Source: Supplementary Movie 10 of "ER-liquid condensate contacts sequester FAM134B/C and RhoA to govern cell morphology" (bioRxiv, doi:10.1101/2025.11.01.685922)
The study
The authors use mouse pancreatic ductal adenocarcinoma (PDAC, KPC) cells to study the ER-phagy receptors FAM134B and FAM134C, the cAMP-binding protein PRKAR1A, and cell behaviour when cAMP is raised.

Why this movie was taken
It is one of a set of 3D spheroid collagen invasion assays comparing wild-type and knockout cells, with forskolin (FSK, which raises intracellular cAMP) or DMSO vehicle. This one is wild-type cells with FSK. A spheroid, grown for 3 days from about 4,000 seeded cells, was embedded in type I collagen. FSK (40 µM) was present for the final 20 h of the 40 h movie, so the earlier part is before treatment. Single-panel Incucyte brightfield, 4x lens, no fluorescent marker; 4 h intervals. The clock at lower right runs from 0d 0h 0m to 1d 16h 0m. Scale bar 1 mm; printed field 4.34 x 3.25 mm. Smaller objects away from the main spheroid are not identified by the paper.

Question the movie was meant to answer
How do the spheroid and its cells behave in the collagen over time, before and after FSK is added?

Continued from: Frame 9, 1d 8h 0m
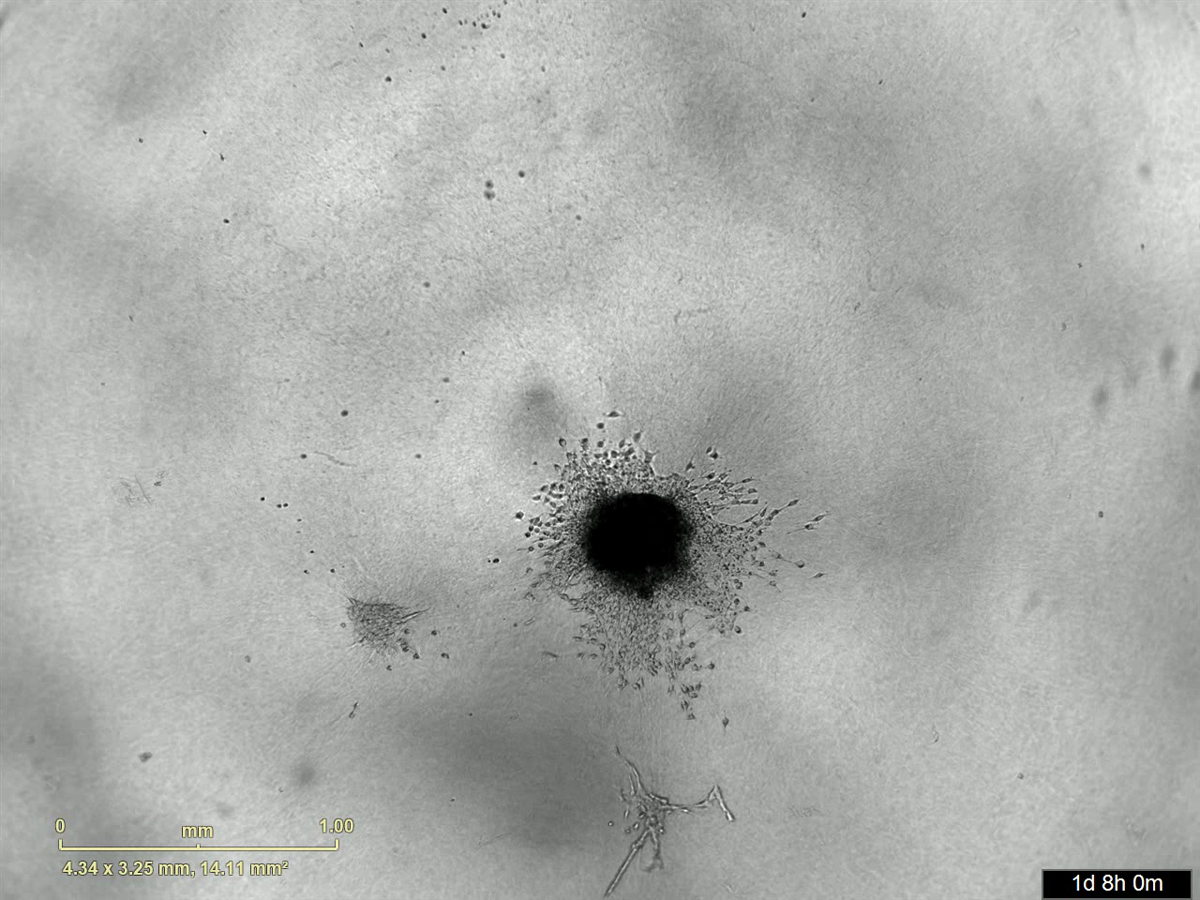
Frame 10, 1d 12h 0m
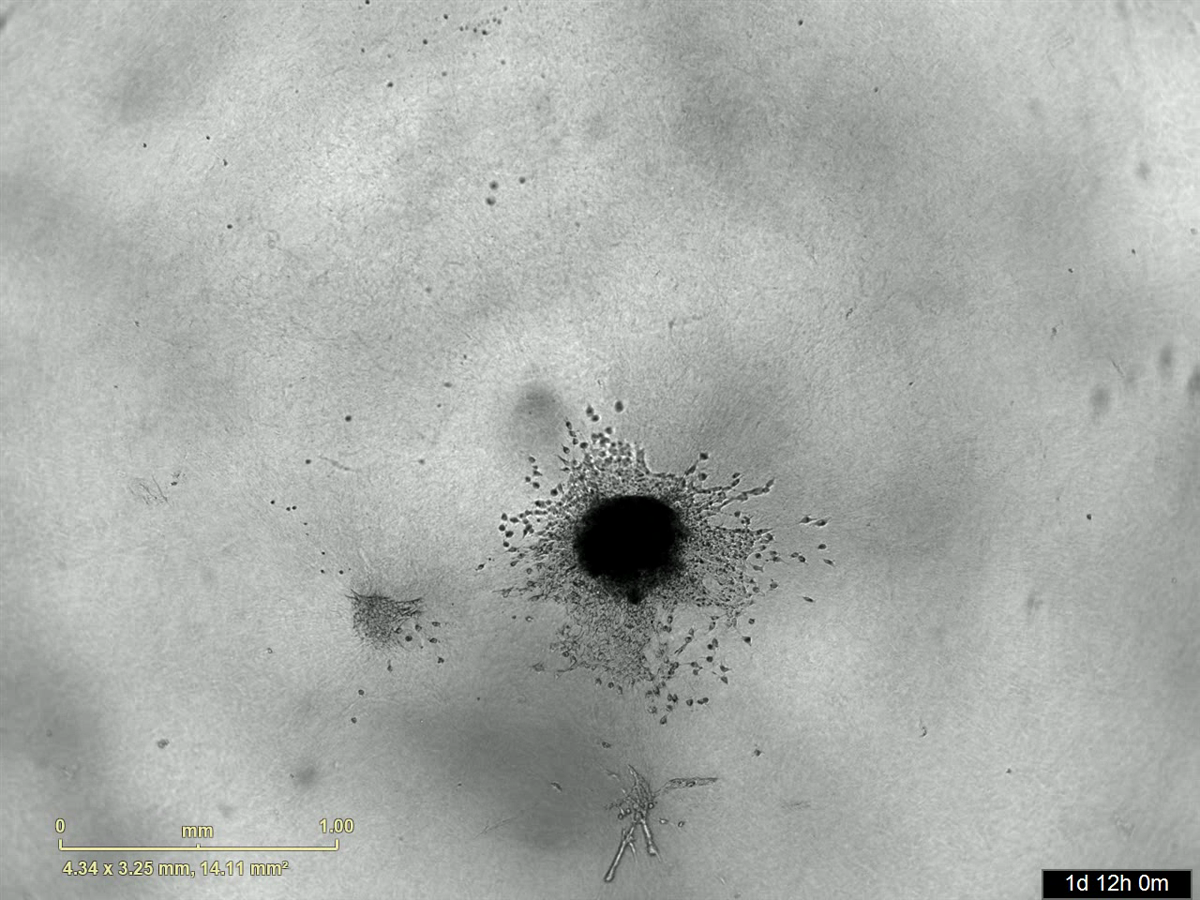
Over scheduled forskolin hours 12–16 the spheroid keeps invading, but more slowly at the right and lower fronts. From the core, the right, upper and main left fronts each gain roughly 0.03–0.05 mm, and the main lower front almost nothing, though one isolated body now lies beyond it and may be a detached emigrant.

Single-cell and collective modes coexist. Lower-right emigrants are rounder and more separate, so the angular shape seen at 1d 8h did not last; beside them cells form a dense mesh, and at the upper right a multicellular strand extends from the rim. Adhesion between cells is therefore not lost everywhere. In the lower satellite, the process toward the spheroid has shortened, while the side branch has straightened and thickened but stays joined by a thin neck, so that link holds as the group remodels. The left satellite keeps a dense body with separate rounded cells on the side facing the spheroid and below.

Traction probably persists: both satellites lie about 0.04 mm nearer the core, and most distant bodies converge by about 0.01–0.03 mm. The gel moving inward could also mask some outward migration. Rounding with persistent traction fits partial cAMP–PKA damping of RhoA, but cannot establish it.

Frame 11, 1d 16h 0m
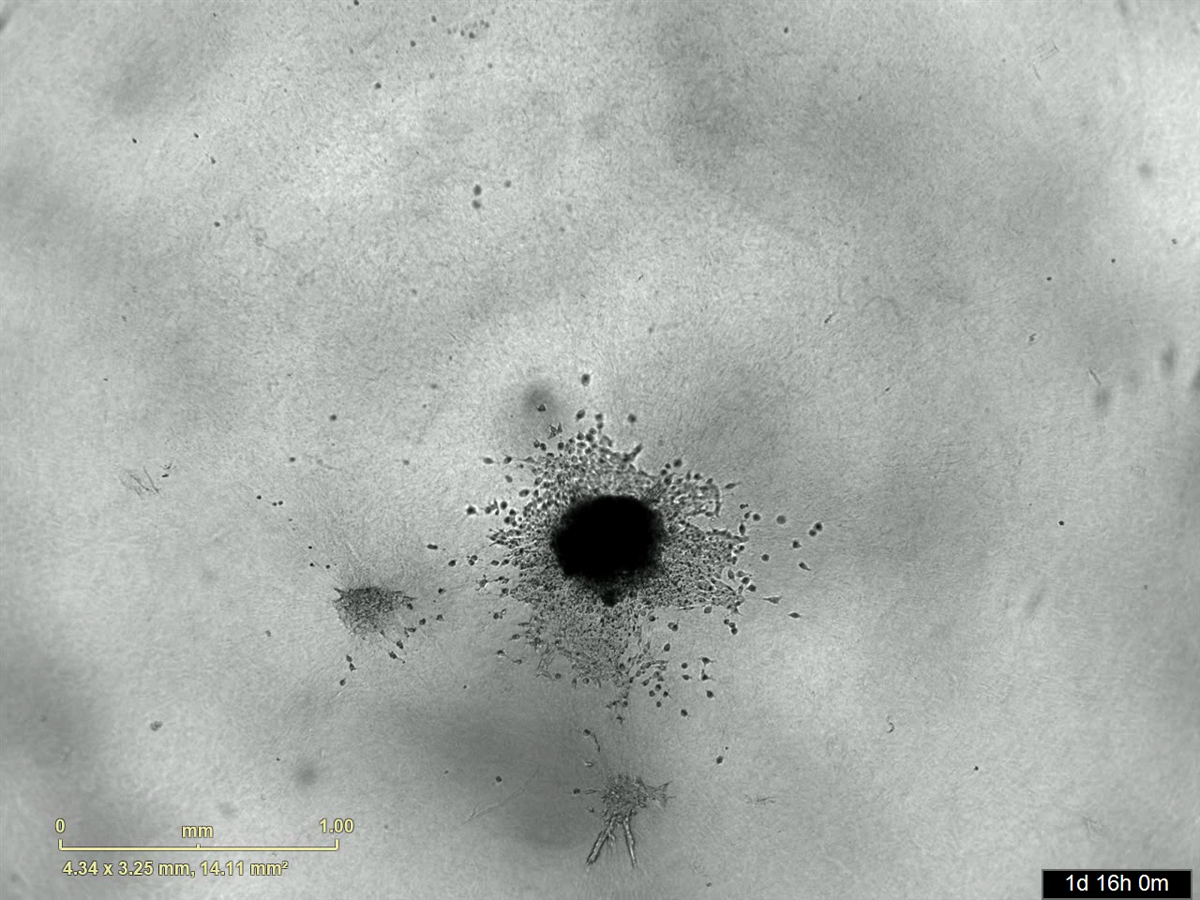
Through the last scheduled forskolin hours (16–20), the spheroid keeps invading, with more single cells ahead of the dense halo. From the core, the main left and right fronts gain about 0.03–0.05 mm, while the main upper and lower fronts barely advance. One rounded cell above the rest, probably the previous leader, reaches about 0.1 mm farther. The upper-right strand seen at 1d 12h has broadened into a lobe with a continuous curved edge of cells, so collective advance there has changed form rather than ended; the dense mesh also persists elsewhere.

Compact cells with tails now crowd the upper and left halo while the core keeps its width. The left satellite sheds rounded cells toward the spheroid and below, so it disperses while its centre stays dense. The lower satellite contracts into a compact mesh: its process toward the spheroid is gone, its side branch and its long leg are shorter, and only a few separate cells lie between the masses. Distant bodies again come about 0.01–0.025 mm nearer, so some traction probably lasts to the end, though passive gel shrinkage could contribute. Scheduled forskolin therefore did not abolish invasion. The DMSO companion spheroid advances in broad cohesive tongues at this time, but the scattering here began before the scheduled drug, so this pair alone cannot assign it to forskolin.

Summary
The spheroid works as a cohesive tumour mass that pulls on collagen while its rim cells invade it. At 0d 0h it was lobed and non-invasive. By 4 h it had compacted from about 0.45 to 0.4 mm and was drawing the gel inward, probably through cadherins, integrins and actomyosin. By 12 h it sent out attached strands. By 16 h these had broken largely into individually resolved cells reaching about 0.27 mm, and two satellite clusters had spread. Advance slowed and many emigrants became compact at 20 h, the scheduled forskolin addition. From 1d 0h to 1d 16h the halo filled and widened unevenly, from about 0.2–0.35 to 0.3–0.55 mm beyond a core that nearly kept its width. Single cells increasingly led, while strands, a lobe and a dense mesh persisted, and surrounding bodies still converged slowly. Raised cAMP should activate PKA through PRKAR1A, but neither cAMP nor PKA activity is visible here.

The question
The movie answers this partly. Before forskolin, wild-type cells compact (0d 4h), invade collectively (0d 12h), then disperse as elongated and rounded cells (0d 16h). After scheduled addition they keep invading until 1d 16h, with more compact, separate cells, and probably keep pulling on collagen, although passive gel shrinkage could add to that. Invasion was clearly not abolished, whereas forskolin with a phosphodiesterase inhibitor strongly suppressed invasion of a human PDAC line in chamber assays (PMC3898478). The DMSO companion spheroid stays cohesive and advances as broad tongues, and the forskolin-treated knockout companion spheroids, ΔFam134b/c and ΔPrkar1a, also stay mostly sheet-like. Scattering is therefore what sets this spheroid apart, but it was already present at 0d 16h, before the scheduled drug. Slowing and rounding were present at 0d 20h, the gel had been displaced at both times, and the plate was probably handled by 20 h. With single examples, whether forskolin changed speed, shape or mode stays unresolved without exact dosing times and replicates.

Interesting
1. Spheroid and satellites may be mechanically coupled. Fine lines join them at 12 h, and they later converge. Tensed collagen could guide invasion; confidence is moderate, since gel-wide contraction contributes. Reflection imaging of fibres, tracked beads and laser cuts between the masses would test this.

2. Cell shape varies with location. Upper-left emigrants stay compact while lower-satellite cells keep long processes until they draw in at 1d 16h, and right-front leaders go from elongated at 1d 8h to rounder at 1d 16h. Rounded cells may have low RhoA tension or, as in amoeboid invasion, high tension. The difference is fairly clear, its cause uncertain. PKA and RhoA biosensors with DMSO controls and matched focus could separate these.

3. The core nearly keeps its width while the halo gains cells. Division may balance emigration, or the core may thin in depth. Confidence in the stable width is high, in replacement low. Nuclear labelling, EdU, death markers and 3D imaging would distinguish them.

